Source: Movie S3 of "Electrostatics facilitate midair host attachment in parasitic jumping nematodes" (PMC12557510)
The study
The authors film infective juveniles of the insect-parasitic nematode Steinernema carpocapsae (about 400 µm long, 25 µm in diameter) jumping from moist filter paper, and combine the tracks with physical modelling to ask how electric charge on a host, air drag and wind affect the jumps.

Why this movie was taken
It belongs to the still-air experiments in which the tethered fruit fly host is replaced by a charged metal sphere, 2.54 mm in diameter, as a hypothetical host. The sphere was connected to a voltage supply; 100 to 700 V were tested in the study, but the value for this movie is not stated. The worms are on the upper edge of vertical wet filter paper on a grounded metal stand. Single side view in greyscale, with no fluorescent marker; sphere at top, paper edge at bottom. Filmed with a high-speed camera at 10,000 frames/s; the movie plays 83.3× slower than real time. The real interval between the movie's frames is not stated. No clock or scale bar.

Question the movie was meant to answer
What path does a jumping nematode take through the air near a charged metal sphere, and where does it end up?

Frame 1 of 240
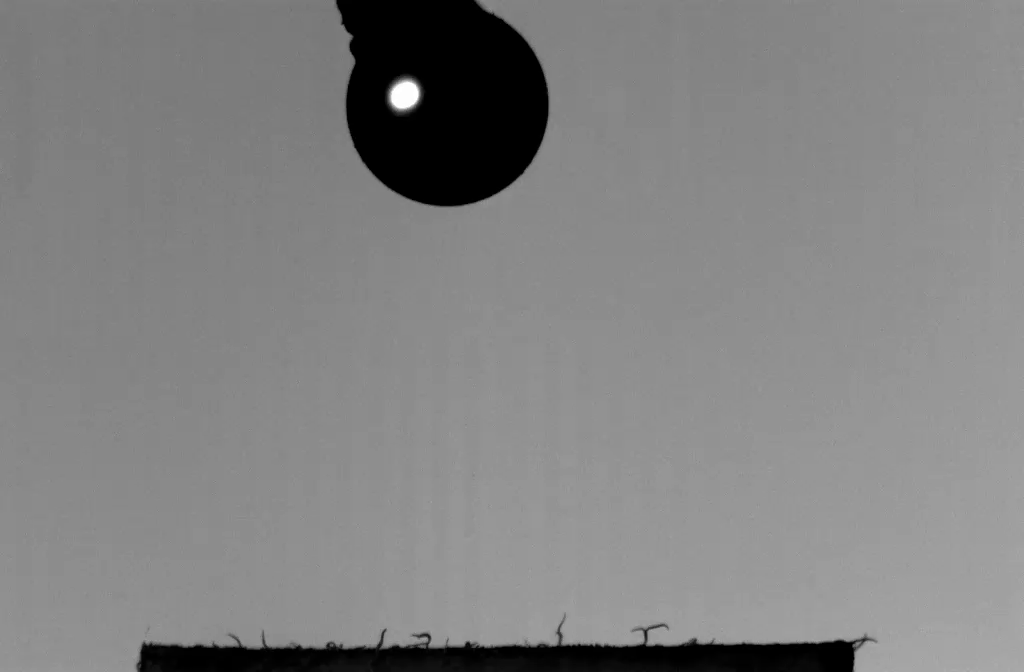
Infective juveniles of *Steinernema carpocapsae* are the non-feeding stage that must find an insect, and they ambush: a worm stands on its tail, waves (nictation) and may jump. From other work, the worm bends its front end back against its body, and the water film holds the loop shut while the bent body wall and pressurised interior store elastic energy. When the film's hold breaks, the body straightens too fast for muscle alone and flings the worm upward, many body lengths. It cannot steer after that, so its path depends on launch, gravity, drag and any electrical force.

Here the sphere stands in for a charged insect. Its field should draw opposite charge from ground through the wet paper into a standing worm, which would leave carrying that charge and be attracted. The experiment asks whether this bends the flight enough to produce a landing.

For now the system is waiting. Several thin projections, upright, curved or hooked, rise from the paper edge; with the sphere as scale, some match a 400 µm worm, though paper fibres could look alike. I cannot identify a loaded loop with confidence. The roughly 5.5 mm gap, about 14 body lengths, holds no visible airborne worm, and the sphere's underside is bare.

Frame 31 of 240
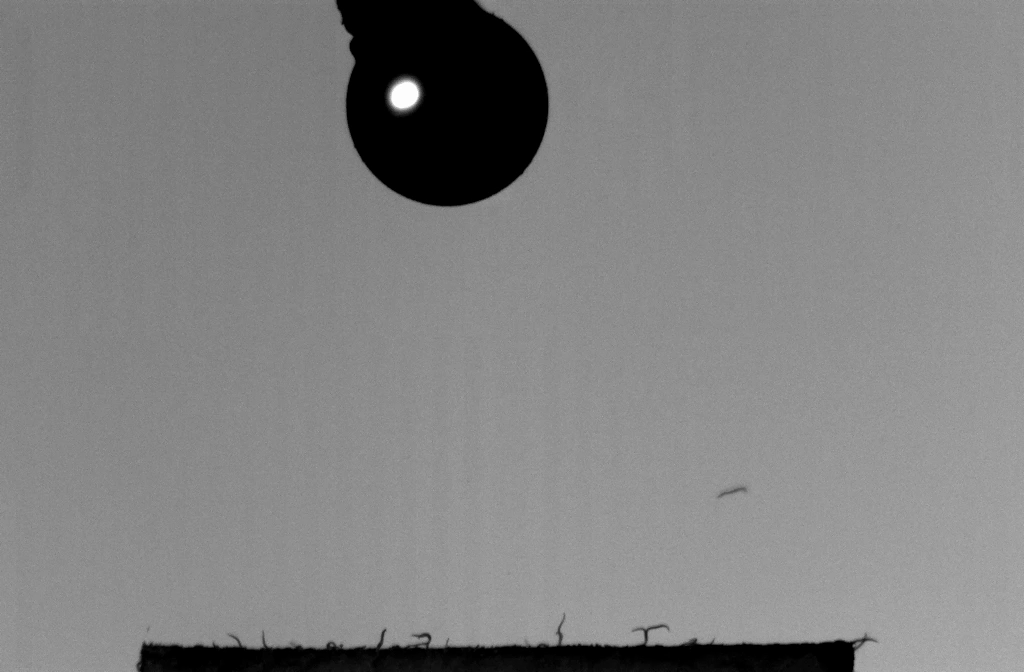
A worm has jumped, and air drag is now draining its launch energy. It took off between frames 8 and 9, rising at only about 30° and heading sideways, away from the sphere, and is now about 1.9 mm above the paper and 3.3 mm to one side of its probable start. There, almost under the sphere, a small low lump disappears from the paper edge in the very frame in which the worm appears in the air. That was probably the water-held loop; the upright projections are still in place.

The worm covers less than a quarter as much distance per frame as just after take-off. Gravity cannot slow sideways motion, but air is thick for so thin a body. Electrical attraction back toward the sphere could add to the braking, though the path does not yet curve back. The body's changing apparent length and tilt show it tumbling, probably from an off-centre launch, with no sign of steering. Its image has also begun to blur even when it lies full length in view, so it is probably drifting out of the focal plane as well as sideways.

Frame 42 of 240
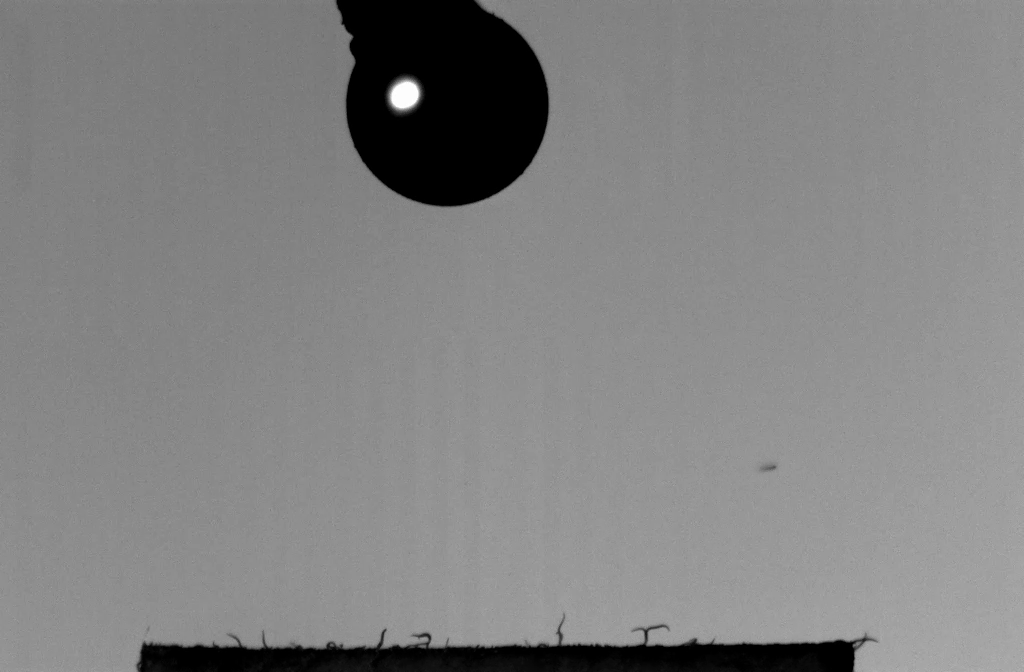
The worm is using up the last of its launch momentum: still rising and still moving away, it has fallen to less than half its speed at the start of this interval. It gained only about 0.3 mm in height and 0.45 mm sideways, roughly one body length each way, so air drag has nearly stopped it. It remains almost 5 mm from the sphere's surface, no closer than before.

The body foreshortens to a dot around frames 37–38 and then lengthens again. That fits a slow tumble passing through an end-on view, rather than active curling. Rotation also changes drag, since a slender body resists air more when moving broadside.

Upward motion has not died before sideways motion, although gravity opposes only the rise. An upward electrical pull could be offsetting some of the weight, but that is a guess from tiny displacements; the path has not turned toward the sphere. As launch speed fades, even a weak, steady force should count for more.

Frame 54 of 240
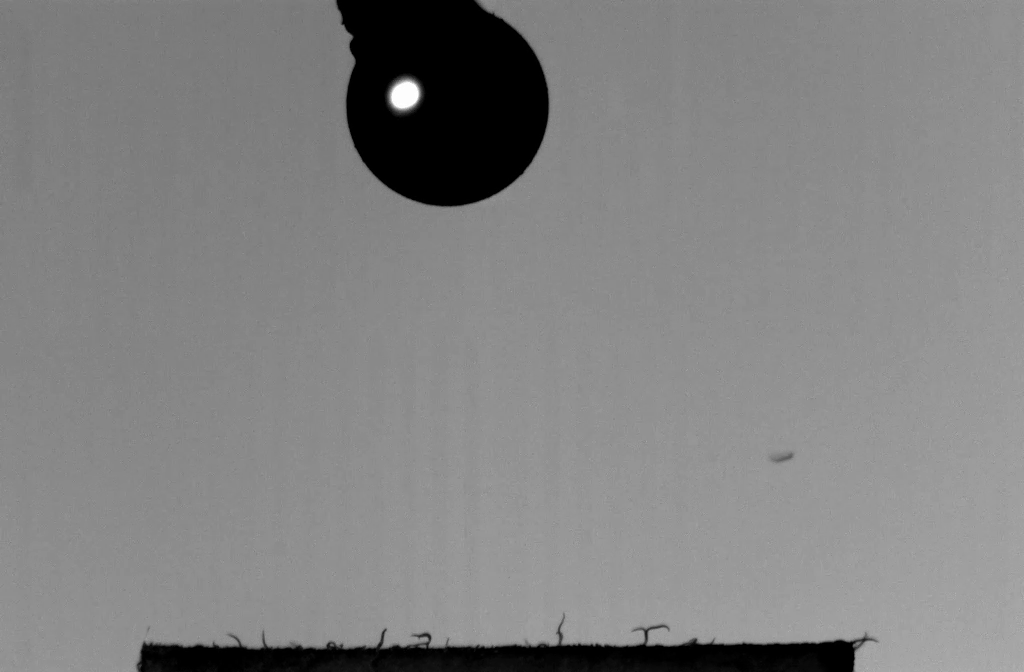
The worm's launch momentum is almost gone, and drag has stopped nearly all its sideways travel. It moved only about 0.17 mm outward and 0.14 mm up, less than half the previous interval's distances, with most of that in the first half. By the last few frames outward drift is barely detectable, while a very slow rise continues.

Gravity alone should have ended the rise before the sideways motion, so this strengthens the case for a pull up and back toward the sphere, where an oppositely charged worm would be drawn. It is still not proof: the path has steepened but not reversed, and the worm remains about 4.8 mm from the sphere's surface.

Tumbling has also largely faded. The slightly curved body keeps nearly the same shallow tilt, probably because air has damped its spin. It does not point toward the sphere, so I see no sign of the field aligning it or of active steering.

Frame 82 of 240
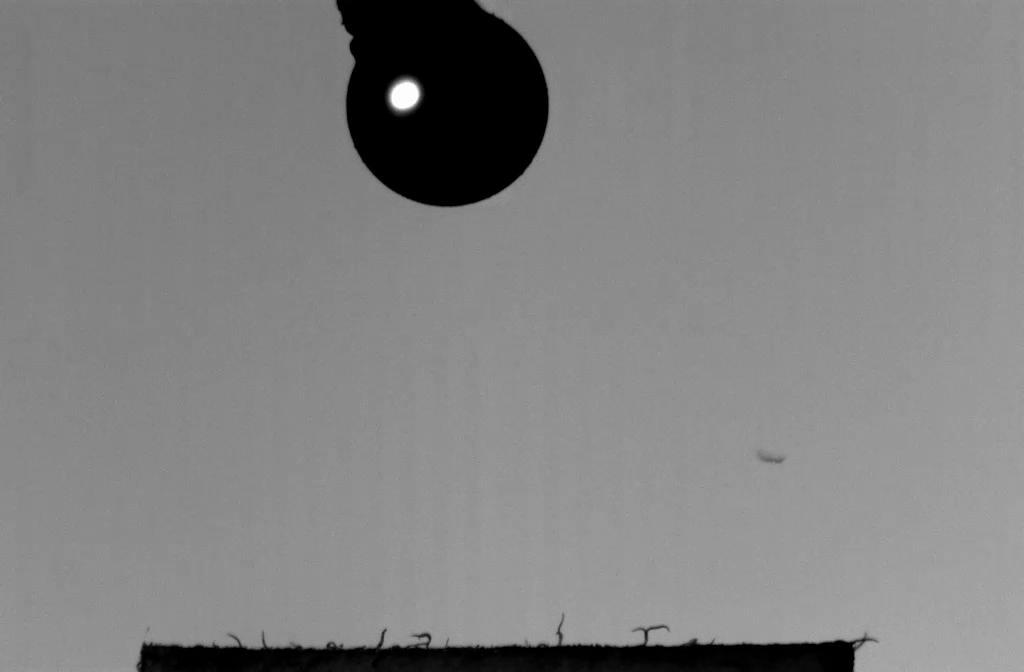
The worm has turned back: a sideways force toward the sphere now outweighs what was left of its launch momentum. Outward drift ends around frames 59–63, then the worm moves inward ever faster, about 0.15 mm in all, leaving it some 4.7 mm from the sphere's surface. Drag can stop a worm but cannot reverse it, and gravity has no sideways component, so this is the strongest evidence yet for electrical attraction. A stray air current remains possible, though this is a still-air trial.

Height barely changes: a tiny final rise, then an equally tiny sag. A falling, tilted body can glide sideways, but this worm moves inward far more than it drops. An upward pull probably cancels most of its weight, as expected with the sphere diagonally above.

The body rotates slowly, so its inner end is now the higher one. That could be residual spin or the field starting to align it; I see no bending that suggests steering.

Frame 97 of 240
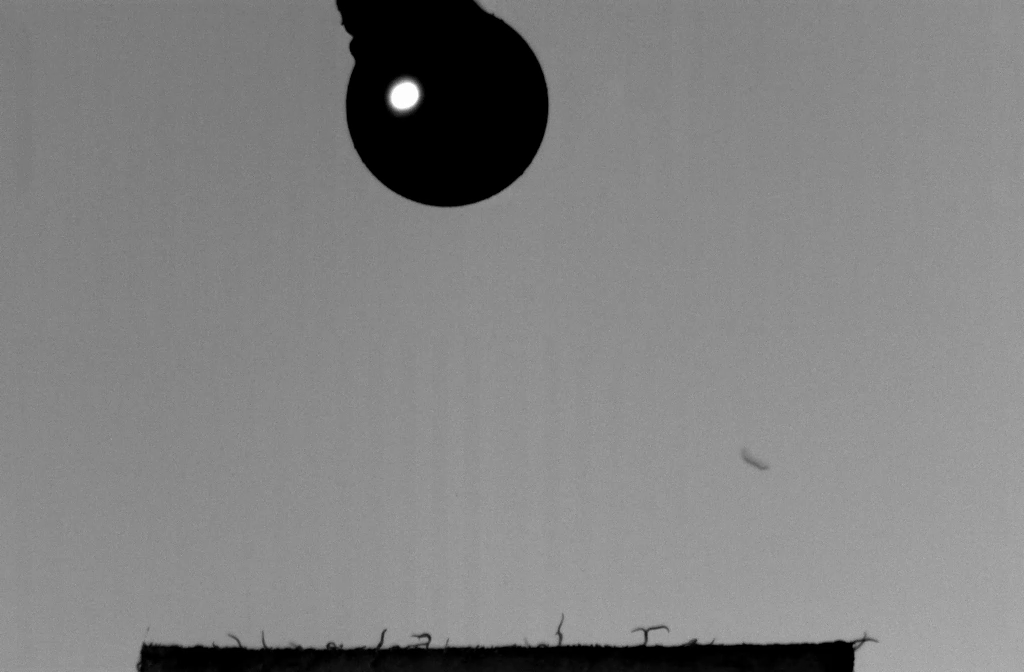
The worm keeps travelling back toward the sphere under a sustained inward force, covering about 0.2 mm in 15 frames and now roughly 4.6 mm from the sphere's surface. Its inward speed is still building, by about a third over the interval, so drag has not yet caught up with the sideways pull. It sinks only about 0.04 mm, so something still seems to carry most of its weight.

The gliding explanation weakens. With the inner end up, a falling slender body should slip along its axis toward its lower, outer end, away from the sphere, yet this worm moves inward. A faint air current still cannot be excluded from a single track.

The body also rotates steadily, its inner end rising from about 10° to about 35° above horizontal and so closer to the direction of the sphere. An electric field tends to align a slender conducting body by separating charge along it, so alignment is plausible. Residual spin would look the same unless the rotation stops at that angle. The curved shape barely changes, giving no sign of active steering.

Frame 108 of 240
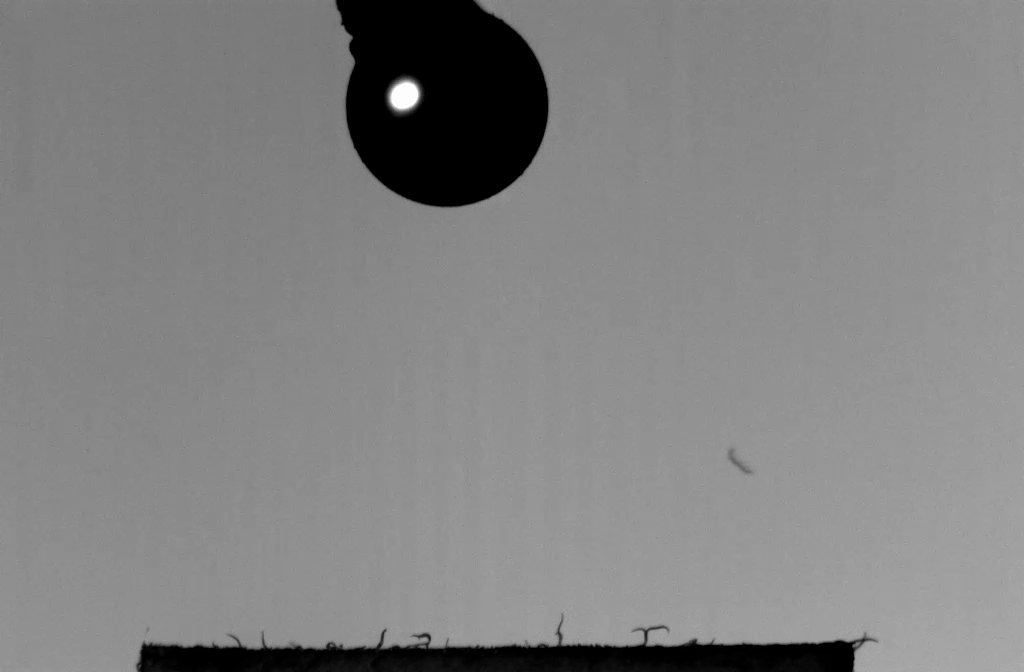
The worm keeps drifting back under the sideways pull, now almost level: about 0.2 mm inward in 11 frames while sinking only about 0.01 mm. It is roughly 4.5 mm from the sphere's surface. Its inward speed is about a tenth higher than at the start of the interval, a slower gain than before, which suggests that drag is catching up with the sideways pull. The slow sinking has all but stopped, so the upward part of the pull is now close to the worm's weight.

The body's inner end has risen further, to about 45° above horizontal, and the sphere lies at about 50°. Rotation appears slower than in the last interval, which favours field alignment a little, although air damping a residual spin could look similar. The hooked shape persists without any bending wave, so the worm still appears to be a passive passenger.

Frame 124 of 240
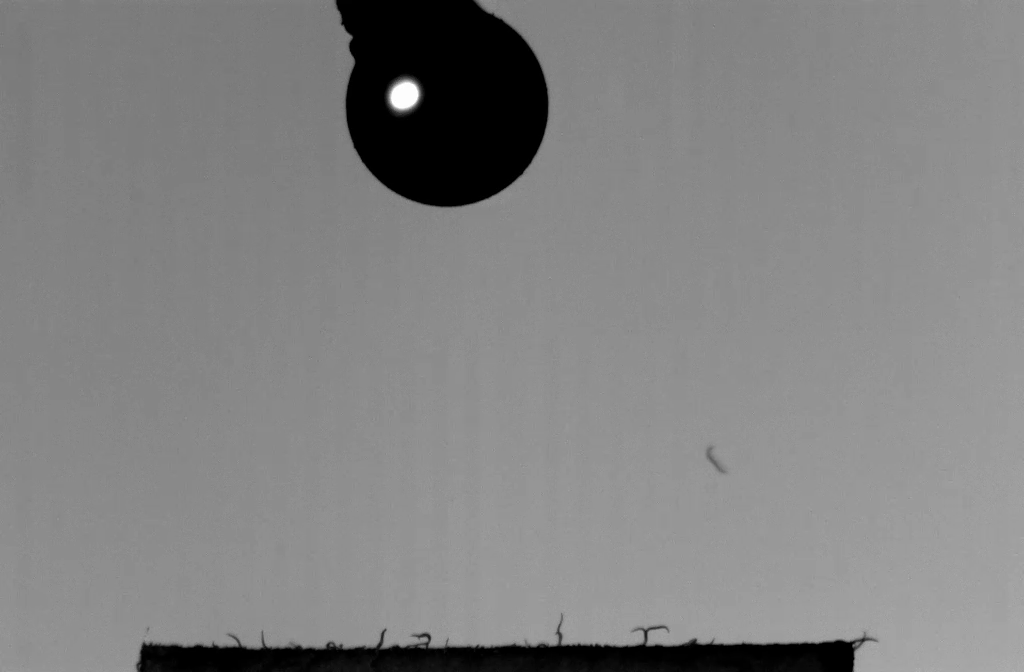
The upward pull has now caught up with the worm's weight: over 16 frames it moves about 0.3 mm inward while gaining only about 0.02 mm in height, so the slight sinking has ended. It is now roughly 4.3 mm from the sphere's surface. A level air current could carry a worm sideways but could not hold it up, so a draught would have to blow both inward and upward. Attraction to the sphere explains both with one force, and its strengthening with approach would explain why sinking stopped here. The inward pace again rises slightly, continuing the slow gain.

The straight-line tilt between the body's ends steepens to about 54–58°, close to the sphere's direction at 53°, and rotation has slowed further. This favours field alignment, but damped spin remains possible until the body holds that angle. The hook persists without a bending wave, so I still see no active steering.

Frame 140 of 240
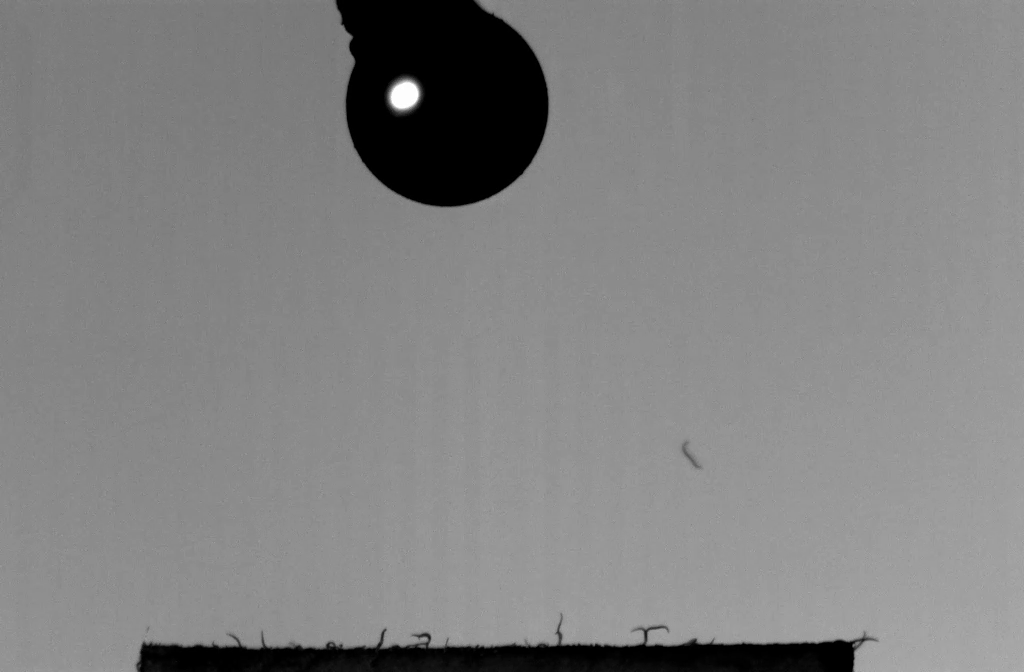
The upward pull on the worm now exceeds its weight, so the animal has begun to climb. It drifts about 0.3 mm inward, as in the previous interval, but also gains about 0.06 mm in height, mostly after frame 129. That leaves it roughly 4.1 mm from the sphere's surface. Sinking, then level travel, then rising is the sequence expected if attraction strengthens as a charged worm approaches. Launch momentum was spent long ago, and a passive body in still air would only fall. An inward, rising draught remains the alternative, but it would have to strengthen along the same path.

The line between the body's ends has steepened slightly, to about 60°, passing the sphere's direction of about 55°. This does not rule out alignment, because the grounded paper should make the local field steeper than a straight line to the sphere; slow residual spin is still possible. The hook keeps its shape, so I see no active steering.

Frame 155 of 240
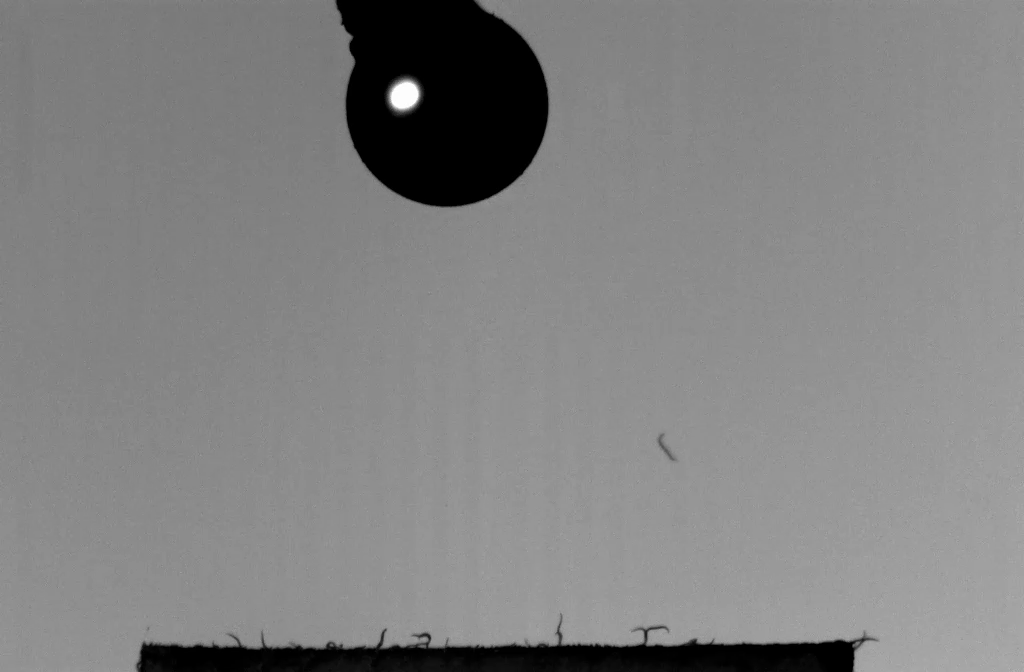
The worm is now higher than its own jump ever took it, so the electrical pull is probably supplying height that its muscles and stored elastic energy did not. It passes its launch peak, about 2.3 mm above the paper, near frame 142 and keeps rising: it gains about 0.1 mm over the interval, against 0.06 mm in the last, while moving another 0.3 mm inward. It is now about 3.8 mm from the sphere's surface. Its path rises at only about 18°, although the sphere lies at about 57°. Attraction explains this if most of the upward pull is still spent carrying the worm's weight and only the small excess lifts it, while the whole sideways pull works against drag alone.

Rotation has nearly stopped, with the line between the body's ends holding at 60–65°. That favours field alignment, as does the earlier history: tumbling had almost faded by frame 54, yet rotation then picked up, which needs a torque rather than leftover spin. Airflow past the hooked body could also supply one, so alignment is probable, not proven. The hook persists without a bending wave, so the worm still looks passive.

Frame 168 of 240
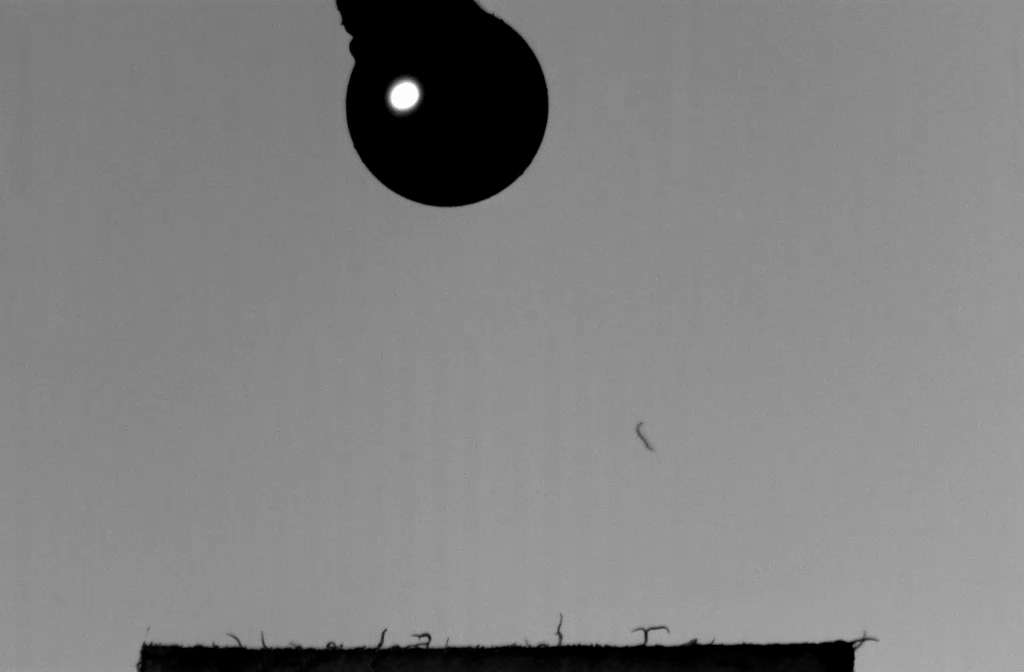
The electrical pull is probably now well above what is needed to support the worm's weight, so its drift is turning into a real climb. It rises about 0.14 mm in 13 frames, about 1.6 times the previous rate per frame, while its inward pace (about 0.27 mm) increases only slightly. Its path steepens from about 18° to 27°, leaving it roughly 3.6 mm from the sphere's surface.

This imbalance fits a central attraction: once weight is nearly balanced, a small gain in pull greatly enlarges the upward excess, whereas the sideways pull grows only in proportion. A draught would have to steepen along the same path, which makes it a poorer explanation. Drag could help too, since a slender, steeply held body slips more easily along its length.

The body steepens only slightly, to about 65–68°, with the sphere at about 59°. That remains compatible with field alignment, and the unchanged hook suggests a passive passenger.

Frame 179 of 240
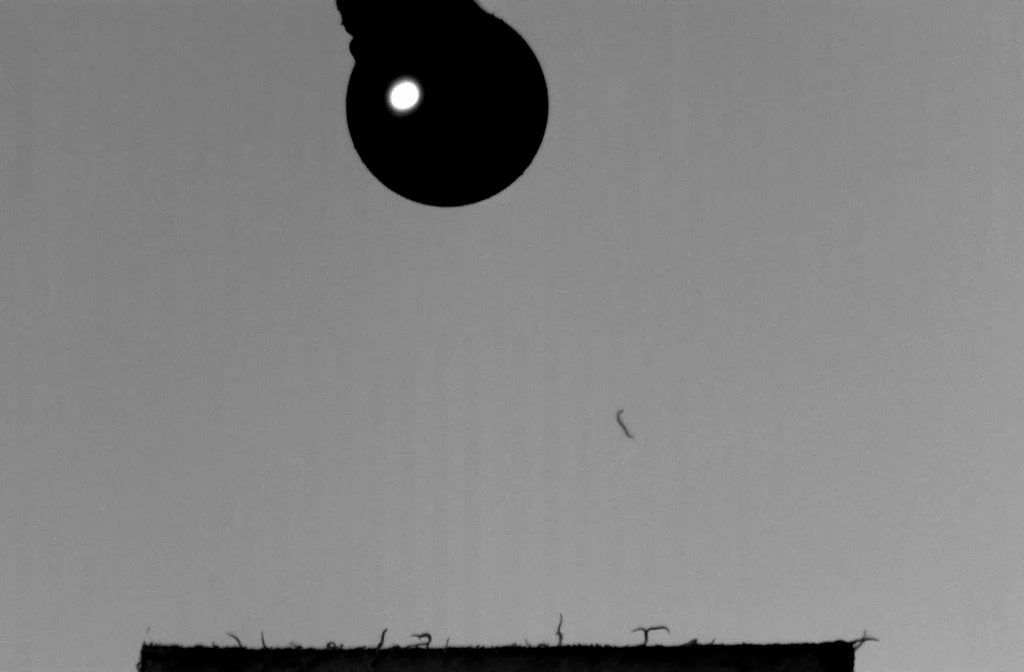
The worm keeps climbing faster as the upward pull outgrows its weight. It rises about 0.15 mm and moves 0.25 mm inward in 11 frames, both faster per frame than before. It is now about 2.7 mm above the paper, nearly 0.4 mm over its launch peak, and roughly 3.3 mm from the sphere's surface.

Its path has steepened to about 31°, while the sphere lies at about 61°. If the pull points at the sphere and drag is similar in all directions, that gap implies an upward pull of roughly one and a half times the worm's weight. The same reasoning fits the earlier level travel, when the two were about equal, so one growing attraction explains both.

The worm's outline, blurred since the outward flight, has been sharpening on the way in. It is probably being drawn back toward the focal plane as well, as a pull toward the sphere would do in three dimensions. The body holds its steep tilt of roughly 65–70°, which still favours field alignment. The unchanged hook gives no sign of steering.

